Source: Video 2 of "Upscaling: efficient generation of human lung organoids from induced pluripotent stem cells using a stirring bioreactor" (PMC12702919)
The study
The authors grow lung organoids from human induced pluripotent stem cells, without added extracellular matrix, and compare manual culture in ultralow attachment plates with culture in a stirred bioreactor. Cells are seeded at 2,500 per well and form embryoid bodies; after 4-5 days a lung differentiation medium is added.

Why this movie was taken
It documents the manual culture version, for the second of two stem cell lines (iPSC #2, which the methods give as iPS01, ALSTEM). Continuous live imaging began 10 days after plating and ran for a further 96 h. Single panel, transmitted light; no fluorescent marker is mentioned, and the colour tint is not described as reporting anything. In the routine protocol medium is changed on alternate days. Frame interval, objective and scale are not stated, and no clock is visible in the two frames checked. Many frames in the file are repeats.

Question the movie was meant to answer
Does the shape, size or surface of the cultured structure change over these four days, and if so how, where and when?

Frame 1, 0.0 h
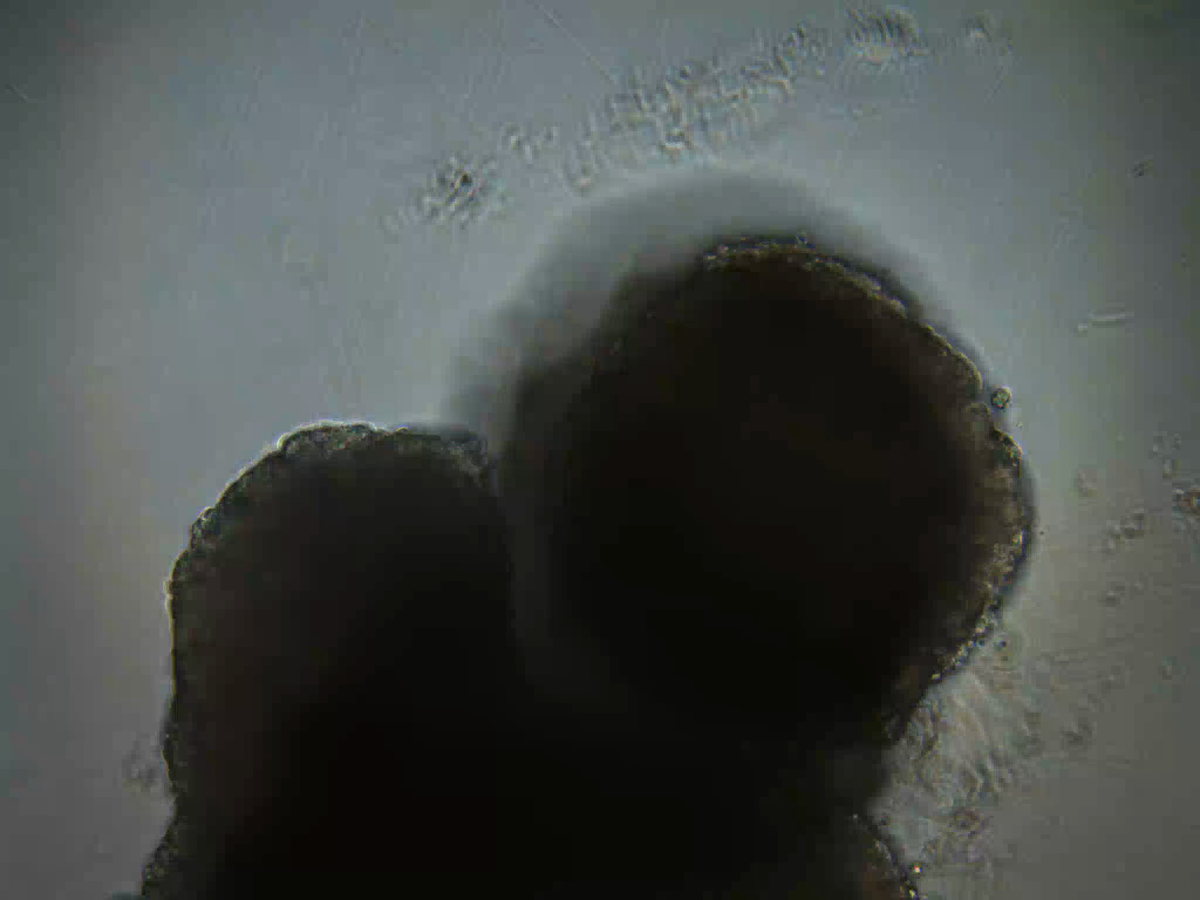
At this stage the iPSC-derived organoid is a thick, solid-looking cell mass that has already taken on a lobed form. Because cells cannot grip ultralow attachment plastic, they hold on to one another, typically through E-cadherin, and round up into an embryoid body. Lung medium, added at day 4-5, should then steer them toward lung-type epithelium and supporting cells. With no matrix added, any matrix must come from the cells themselves. Growth, cell sorting and epithelial tension can all reshape such a tissue, and the next 96 h test whether they visibly do so here.

At day 10, two broad, rounded lobes meet at a deep cleft and merge into a common body that runs out of view. They could be outgrowths of one aggregate or partly fused bodies; one frame cannot tell. The tissue blocks nearly all light, so any lumens or dying core would be hidden, and only the thin margin is readable. There the surface cells make a fine, bumpy rim, with no clear smooth epithelial band or small buds. A blurred shadow around the larger lobe suggests that it also extends out of focus. One round body, probably a shed or loosely attached cell, sits at this lobe's edge, and looser material, perhaps shed cells or secreted matrix, lies beside its base.

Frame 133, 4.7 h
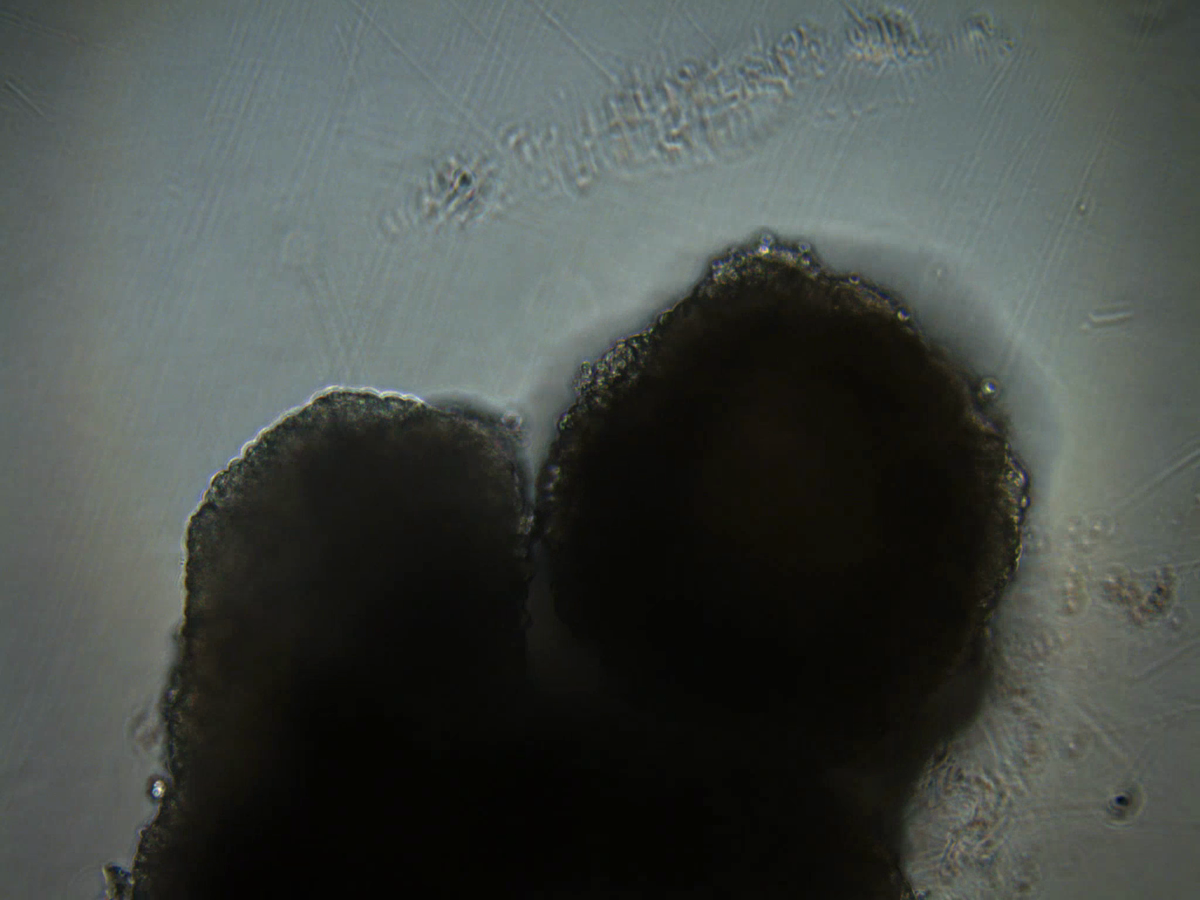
The organoid is probably rolling or settling as one body more than it is growing. Debris and scratches on the plate stay put, so the stage has not drifted, yet the larger lobe's blurred overhang on the cleft side steadily shrinks, fastest around 1.6-2.4 h, and what remains now lies on its opposite flank. The smaller lobe then edges forward, mostly after 2.4 h. An unattached mass can tip under gravity or medium flow; contraction in the tissue could add to this, but a projection cannot separate the two.

The tilt brings the cleft-side surfaces into focus, showing that the lobes have separate, bumpy faces deeper than was visible before. Whether they are fused bodies or outgrowths remains open. Granular cells line the larger lobe's newly visible flank, and its tip looks rougher, with small round cells that may be loosening or dying. Single round bodies also appear at the cleft around 2.4-3.2 h, probably shed cells. Neither lobe has clearly enlarged.

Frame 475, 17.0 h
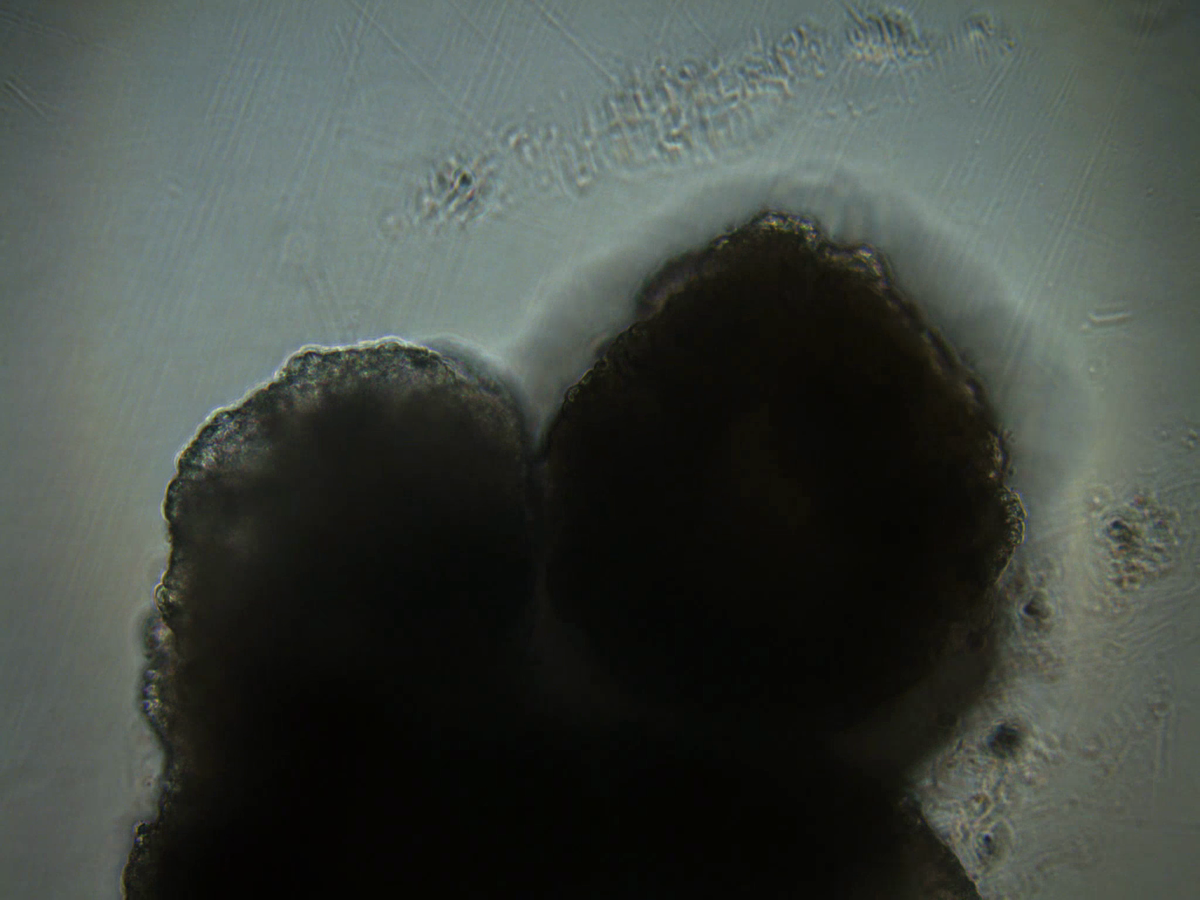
The organoid now seems to be expanding, not only tipping. The smaller lobe advances steadily throughout and also broadens along its outer flank, while the common body spreads outward at its base on the opposite side. Rolling alone would not easily push opposite margins outward together, so proliferation, perhaps with fluid uptake or tissue spreading, probably contributes. Twelve hours is less than a typical human cell cycle, which fits the modest gain.

The larger lobe changes more in profile than in width: its tip moves slightly forward and its shoulders become straighter. From about 10.9 h its out-of-focus part extends again on the cleft side, so the earlier retreat there was not lasting; the mass may have rocked back, or its out-of-focus part may be growing.

The smaller lobe's rim becomes thicker, bumpier and more translucent, suggesting thinner or looser tissue there, but not a defined epithelium. The lobes meet closer to the cleft mouth, though contact does not prove fusion. Fewer round cells cling to the larger lobe's tip, while dark clumps, probably shed cells, collect beside the base.

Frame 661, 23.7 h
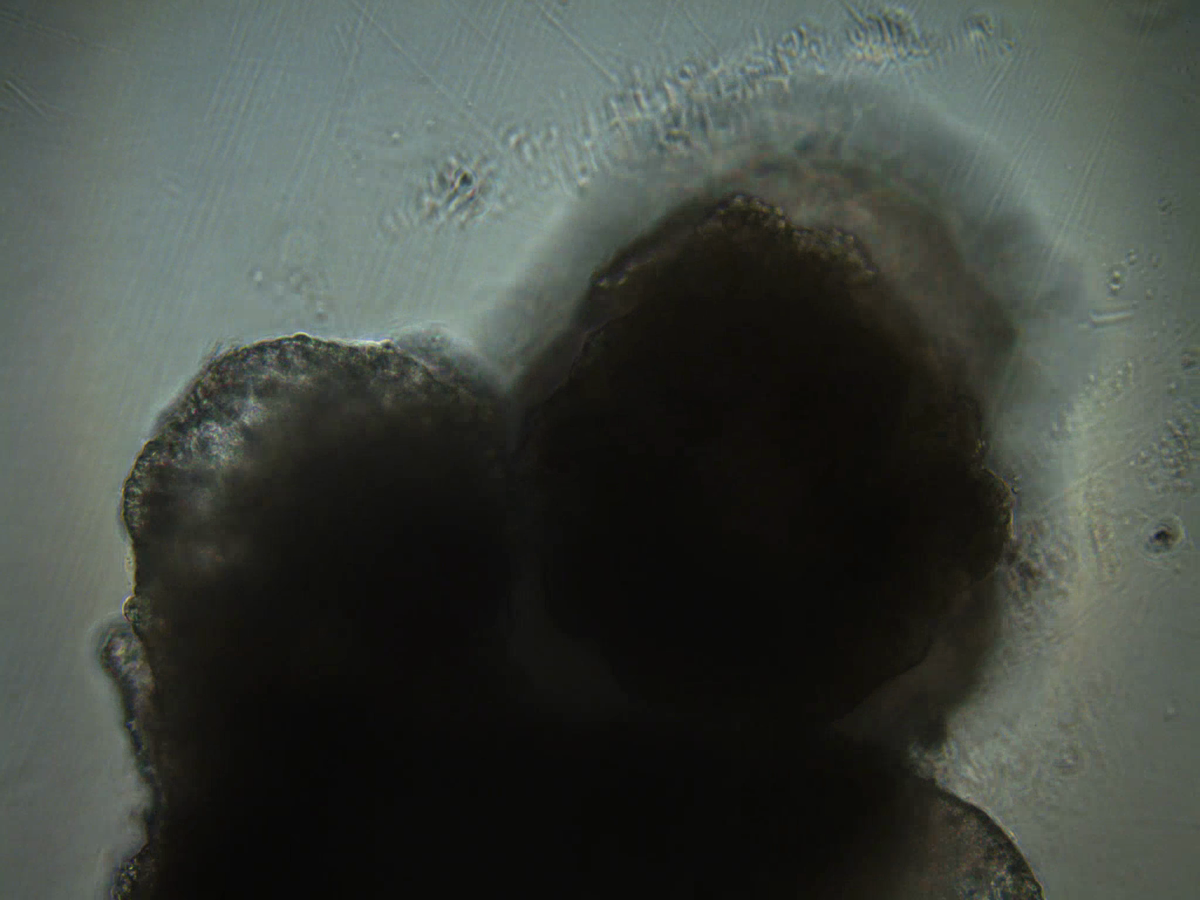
The organoid is still expanding, but now unevenly: paler, probably thinner or fluid-rich tissue is emerging beside its dense core. From about 18 h, translucent tissue spreads steadily beyond the larger lobe's outer shoulder, and the out-of-focus part also reaches farther forward. The dense rim shifts only slightly toward the cleft. Local growth or swelling, perhaps around a lumen, could cause this. Rotation exposing a different face remains possible, since the new tissue lies at another depth and shows no resolved epithelium or cavity.

Rotation alone fits the whole outline less well. The smaller lobe moves outward while its forward advance nearly stops, and a rounded, translucent bulge emerges at the opposite base. Pale patches spread beneath the smaller lobe's rim, perhaps small cavities or looser tissue, and a flap on the flank below it swings outward.

The lobes press closer, hiding more of the cleft. Two dark clumps approach the organoid, perhaps carried by flow or pulled through cell-made matrix.

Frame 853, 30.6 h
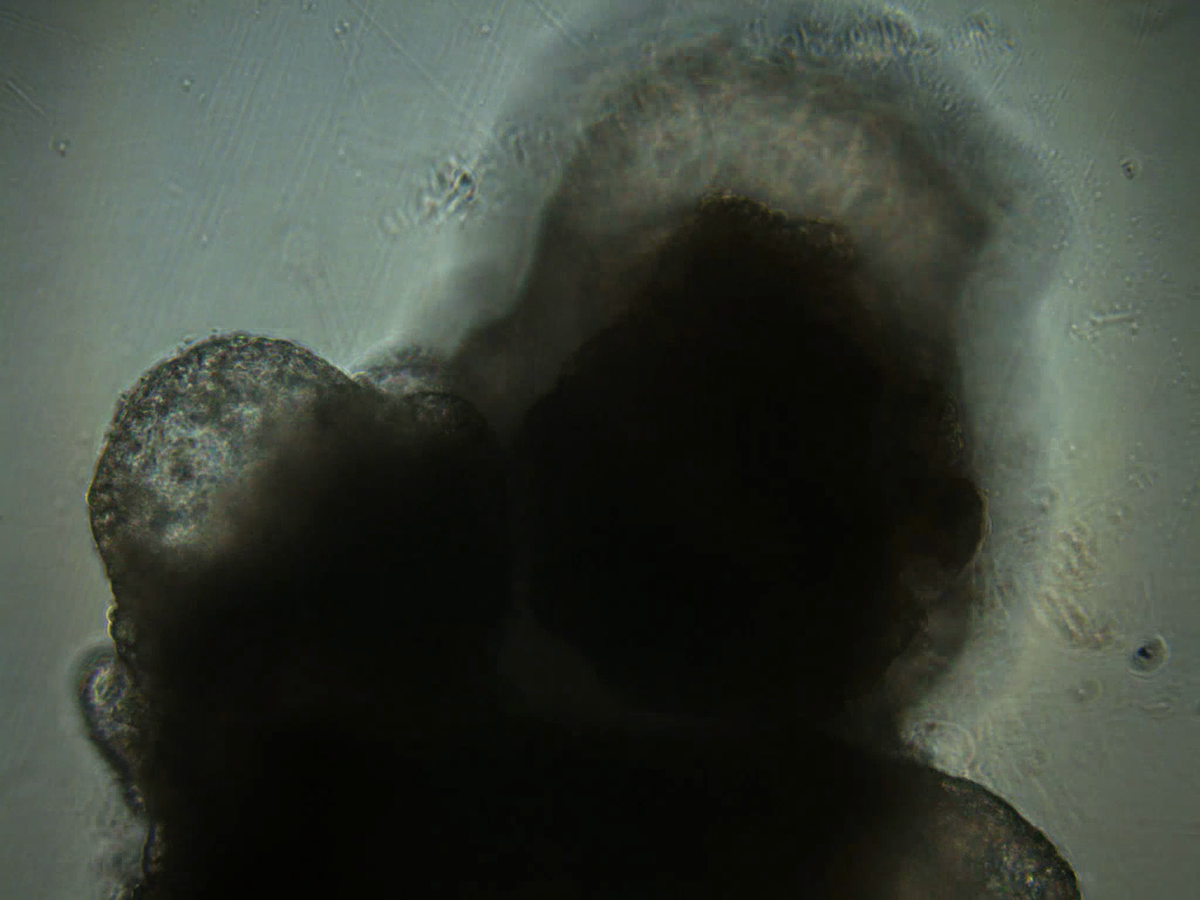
The organoid is now ballooning at several margins at once, which favours local swelling or thinning over simple rotation. The smaller lobe's loose, patchy rim becomes one broad translucent dome, bulging outward but hardly forward. A small rounded bump beside the cleft, already present out of focus when the interval begins, sharpens from about 27-28 h as the notch between it and the dome deepens. It therefore looks like existing tissue coming into focus beside a swelling neighbour, not a surface newly subdividing. The flap on the lobe's flank rounds into a pale-centred bud, and the base on the opposite side keeps expanding.

Beyond the larger lobe's tip, pale tissue advances well past the dense core, most clearly after 27 h. The core's forward end narrows and its outer flank retreats slightly, so tilting or contraction probably still contributes there.

In other iPSC-derived lung organoids, forskolin causes swelling that is lost with cystic fibrosis mutations (PMC10094586), so fluid secreted through the chloride channel CFTR can inflate them. That may be happening here, but the domes' mottled interiors show no resolved cavity or epithelial wall. A free clump shifts abruptly along the organoid's flank around 27–28 h, which fits flow or detachment better than steady pulling through matrix.

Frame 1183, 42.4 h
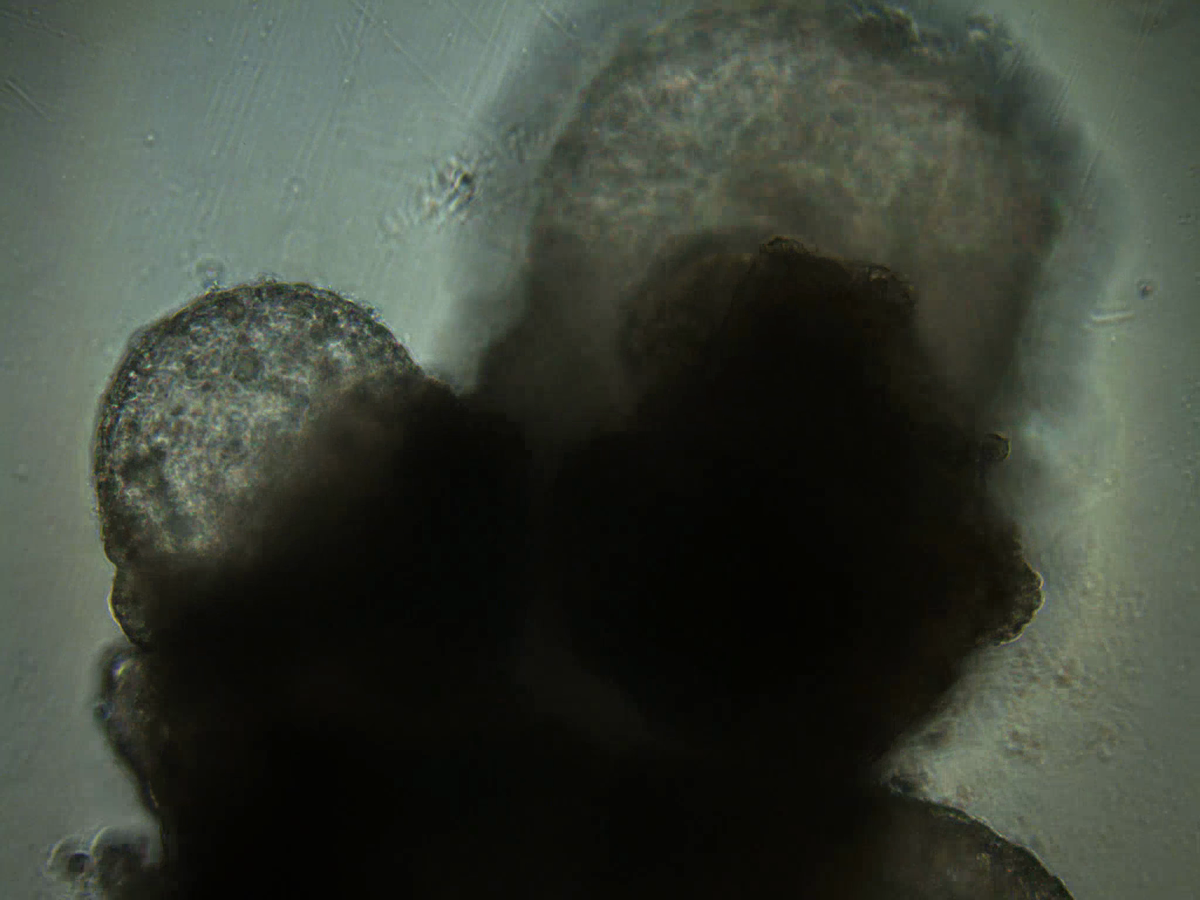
The organoid keeps swelling through its two thin-walled-looking domes, while the dense core does not share the advance. The smaller lobe's dome pushes outward until about 36 h, then mainly forward, becoming larger and more evenly translucent. The pale dome beyond the larger lobe widens and nearly leaves view, yet the core tip in front of it retreats and shifts away from the cleft. These opposed movements favour local inflation or tissue growth, probably fluid-driven, although no cavity is resolved. A darker surface layer now outlines the smaller dome, perhaps an epithelial sheet, but an optical edge could look similar.

After 36 h, the smaller lobe's flank drifts back inward while the larger lobe's outer flank extends into a blunt knob, so some tilting probably continues. The opposite base no longer expands. The bump beside the cleft disappears behind or into the dome, while a notch sharpens on the dome's outer flank. Round cells appear on the dome's surface, consistent with shedding.

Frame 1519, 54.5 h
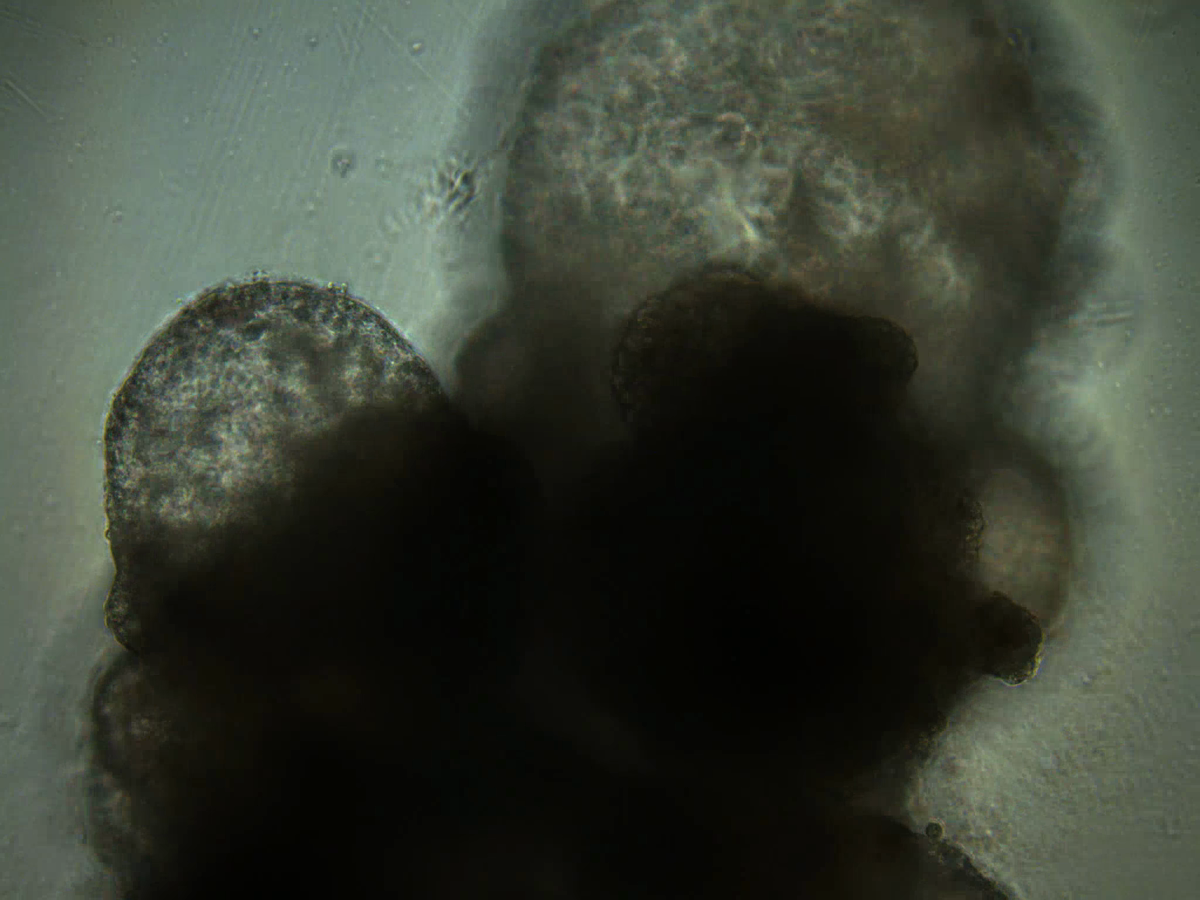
The smaller lobe's dome collapses abruptly and then slowly refills, while a third pale swelling forms elsewhere on the organoid. At about 43.1 h, between two successive images some 20 minutes apart, the dome's radius falls by roughly 15% and its tip and outer wall both pull in. The core tip and knob hardly move in that step, and marks on the plate stay put, so tilt or rolling explains little of it. Rapid fluid loss through a brief leak or from a rupture is more likely, though no breach is seen. The dome re-expands over hours and its tip is back at its earlier position by about 54 h, which fits renewed secretion, with growth possibly adding to it. Loose cells beside the base shift from image to image both before and after the collapse and have cleared by about 44 h, so a disturbance of the medium cannot be excluded as a trigger.

Behind the knob on the larger lobe's outer flank, a smooth, translucent dome appears from about 48-50 h and enlarges to the end. Its even, pale interior and smooth outline make it the most cyst-like structure yet, probably fluid-filled under a thin cell layer, although tilting could also bring it into view.

The largest dome widens slightly, now beyond view, and shows a coarse network, perhaps cell strands or folds. The core tip retreats and rounds into separate lumps, while the opposite base withdraws, so reorientation continues alongside swelling.

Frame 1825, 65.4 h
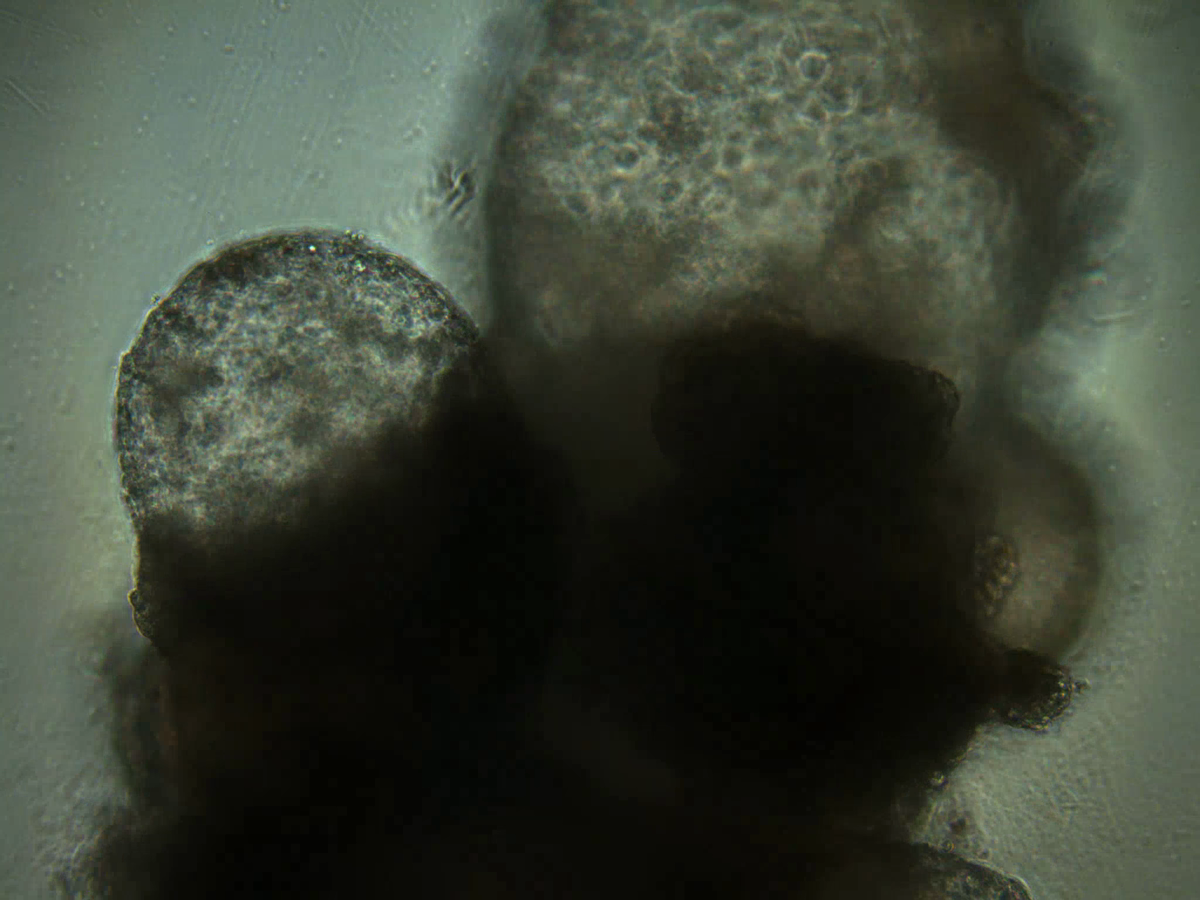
The organoid continues to inflate while its whole body is repositioned. The smaller lobe's dome advances steadily and widens slightly, passing its size before the collapse, so growth probably adds to refilling. Between about 58 and 60 h both domes, the core, knob and smaller-lobe flank all slide together toward the larger lobe's outer side, and the plate marks do not move, so this is bodily movement of an unanchored mass. Over the whole interval the largest dome nevertheless widens by about 3–5%. The cyst-like swelling also lengthens along the flank, though most of its outward displacement belongs to that slide.

From about 60 h the largest dome's coarse network resolves into many rounded outlines, so it is more likely a cobblestone-like layer of cells or small vesicles than the strands or folds I suggested. Its wall may be thinning or coming into focus; the outlines do not establish lung identity.

The core tip retreats and its lumps blend back together in projection, while the flank bud withdraws and blurs, consistent with continuing tilt. The knob lengthens and its tip becomes granular, perhaps from loosening cells, and a cell cluster now stands out against the cyst-like swelling.

